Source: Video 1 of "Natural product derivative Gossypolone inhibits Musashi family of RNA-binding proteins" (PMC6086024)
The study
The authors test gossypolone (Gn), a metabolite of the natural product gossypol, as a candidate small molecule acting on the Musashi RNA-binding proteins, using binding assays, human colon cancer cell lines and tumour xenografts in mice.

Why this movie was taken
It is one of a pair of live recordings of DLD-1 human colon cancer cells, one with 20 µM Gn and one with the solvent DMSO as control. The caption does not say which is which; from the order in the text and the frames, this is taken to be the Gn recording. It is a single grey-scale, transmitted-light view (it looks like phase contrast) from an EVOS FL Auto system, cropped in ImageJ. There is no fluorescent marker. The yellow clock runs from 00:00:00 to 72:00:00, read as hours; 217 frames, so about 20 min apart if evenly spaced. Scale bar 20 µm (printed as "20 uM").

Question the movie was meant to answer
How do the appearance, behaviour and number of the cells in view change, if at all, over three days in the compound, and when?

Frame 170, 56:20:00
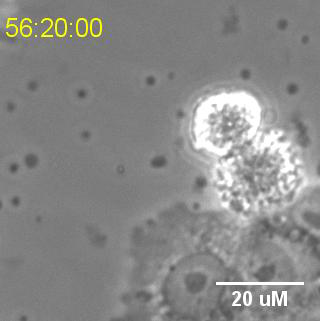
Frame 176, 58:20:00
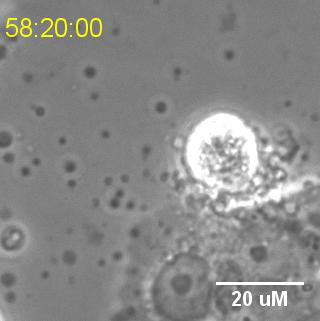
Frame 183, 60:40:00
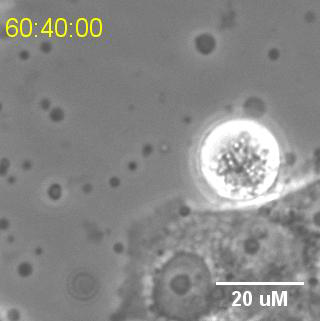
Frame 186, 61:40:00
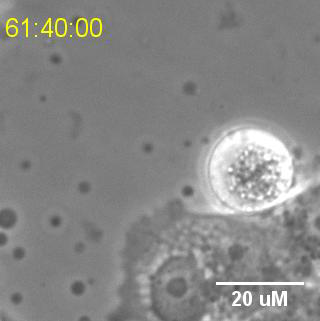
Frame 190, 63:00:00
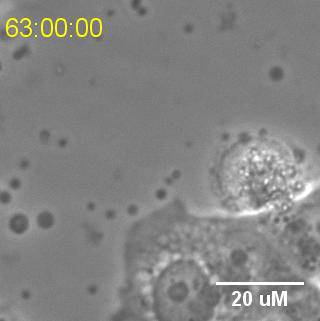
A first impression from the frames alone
Pale vacuoles begin as a palisade against one side of the nucleus, away from the corpse, then enlarge. Seen: around 58:20 to 59:20 pale round compartments form a row hugging the nuclear edge on the lamella side, not the side facing the dying cell. They then fill the cytoplasm by 61:40, and by 67:40 to 69:40 they are larger and apparently fewer. Within view, the cytoplasm further along the sheet instead contains dark granules and stays largely free of pale vacuoles. The cell keeps its skirt until 70:40. Inference: the starting side weakens engulfed corpse material as the source. Growth with falling number would fit fusing endolysosomes or macropinosomes, whereas a row tight against the nucleus could fit swollen perinuclear ER. Established: PIKfyve loss gives pale endolysosomal vacuoles, and paraptosis gives swollen ER and mitochondria. This points to a stress state unlike the non-foamy collapse of the central cell, with no tested link to Musashi.

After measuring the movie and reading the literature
Pale bubbles ring one nucleus before cell collapse
In one drug-treated colon cancer cell, pale bubbles about two micrometres wide formed along the far side of the nucleus, lined the side facing a dying neighbour about three to four hours later, and filled much of the visible cell before it collapsed.

This is one cell in the only treated movie, and no test of organelle or cause was possible. A colon cancer cell lying beside a dying neighbour fills with pale vacuoles over roughly 13 to 16 hours, then collapses at 71:00. The first reader said the vacuoles begin as a row against one side of the nucleus, away from the corpse, and then grow and become fewer. The row is real: separate round bodies sit against the left nuclear edge by frames 174-179 and later fill the visible cytoplasm.

The order of sides holds with limits. I tracked the nucleus and compared its rim with the cytoplasm further out. The upper-left rim rose at frames 174-178, the corpse-facing rim at 186-187 and the top at 189, a lag of three to four hours. Against this, the two left sectors rose only weakly, the top followed the corpse side, raw brightness hid the order behind halo, and fine pale texture lay on the corpse side early. The lower nucleus is outside the picture.

Growth is small, 1.88 to 2.07 micrometres among detected vacuoles, and one detector showed none. Number did not clearly fall and no fusion was followed. So 'larger' is weakly supported and 'fewer' is not shown.

The DMSO movie shows no such cell by eye in 31 sampled frames. My automatic comparisons did not separate the movies or failed. A drug effect is plausible, not demonstrated.

The far-side start weakens digestion of the corpse as the source but cannot exclude it. I favour swelling of perinuclear ER or mitochondria (about 45%), with endolysosomal or autophagic vacuoles close behind (38%). (-)-Gossypol causes calcium-dependent ER stress in colon cells, and gambogic acid swells mitochondria round the nucleus before ER vacuoles fuse. The rival is supported by the nearest paper, PMC6347595: DLD-1 cells under a CK2 inhibitor form acidic vacuoles that enlarge before collapse. Transmitted light cannot choose between them.

The source paper describes autophagosomes after 14 hours and apoptosis in the central cell. Its Fig. 3c panel at 64:20 happens to show the neighbour's row, unmentioned in text or caption. Vacuolation before death is well known. What is left as new is the far-side-first order under gossypolone, in one cell. It suggests that 'autophagosomes then apoptosis' may not describe every cell in that field. More treated cells with ER, mitochondrial and lysosomal markers would decide it. Nothing here bears on Musashi.

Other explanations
1. Endolysosomal, macropinosomal or autophagic vacuoles (about 38%). For: the paper shows LC3/p62 change with Gn; DLD-1 cells given a CK2 inhibitor form LysoTracker-positive vacuoles that enlarge while falling in number, then collapse. Against: here number does not clearly fall. Position alone does not exclude it, since lysosomes also gather round the nucleus.
2. Digestion of the dead neighbour (about 5%). For: the corpse touches this cell and its death comes first (about 50 h); fine pale texture lay on its side early. Against: discrete rim vacuoles begin on the far side; no uptake seen.
3. Phototoxicity, medium exhaustion or debris over 3 days (about 10%). A light-dependent perinuclear vacuole is known with another plant extract, but as one large vacuole. Against: DMSO cells filmed on the same clock do not foam by eye, but the light dose is not reported and a drug could sensitise cells.
4. Halo or focus shift (about 2%). The row is resolved as separate bodies in frame after frame for over 30 frames while nuclear edge and nucleolus stay sharp; single vacuoles were not tracked.

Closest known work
Nearest: PMC6347595 (opened): DLD-1 cells with silmitasertib; many small vacuoles, then fewer and larger, then collapse. Same line, appearance and outcome; differs in drug, faster time, acidic vacuoles, no nuclear-side order in the passages read.
PMC6385239 (opened): gambogic acid; mitochondria swell round the nucleus, then ER vacuoles fuse. Differs in drug and cells; markers used.
PMC7464284 (opened): AT101 gives Ca2+-dependent ER stress in HCT116; no vacuoles in the passages found.
PMC9628887 (opened): gossypol in pancreatic cells, TEM: damaged mitochondria, autophagosomes, abnormal vacuoles; fixed cells.
PMC3574070, PMC6614446 (opened): apogossypol reorganises ER tubules, not lumen swelling.
PMC4019476 (opened): AT101 raises autophagic vacuoles by LC3.
PMC8032633 (opened): gossypol in melanoma; no match for vacuoles or swelling.
PMC7917763 (opened): single light-dependent perinuclear vacuole.
PMC5342458 (opened): review of vacuolization in cell death.
Left as new: only the drug (gossypolone) and the far-side-first order, in one cell.

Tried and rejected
Raw rim brightness: order masked by corpse halo. LoG blobs: detect ordinary texture before onset, flat in number and size. High-amplitude blob density: does not separate Gn from DMSO, and early Gn (5.8) is no lower than late (5.1), so it is no support. DMSO rim contrast: fits locked on to nucleoli; discarded. Dark granules in the front cell: 0-5 per frame at 130-146, 0-1 at 156-184; too few to say they turn pale. Nucleolus looks rounder with a pale centre late, but its area is noisy; not claimed.

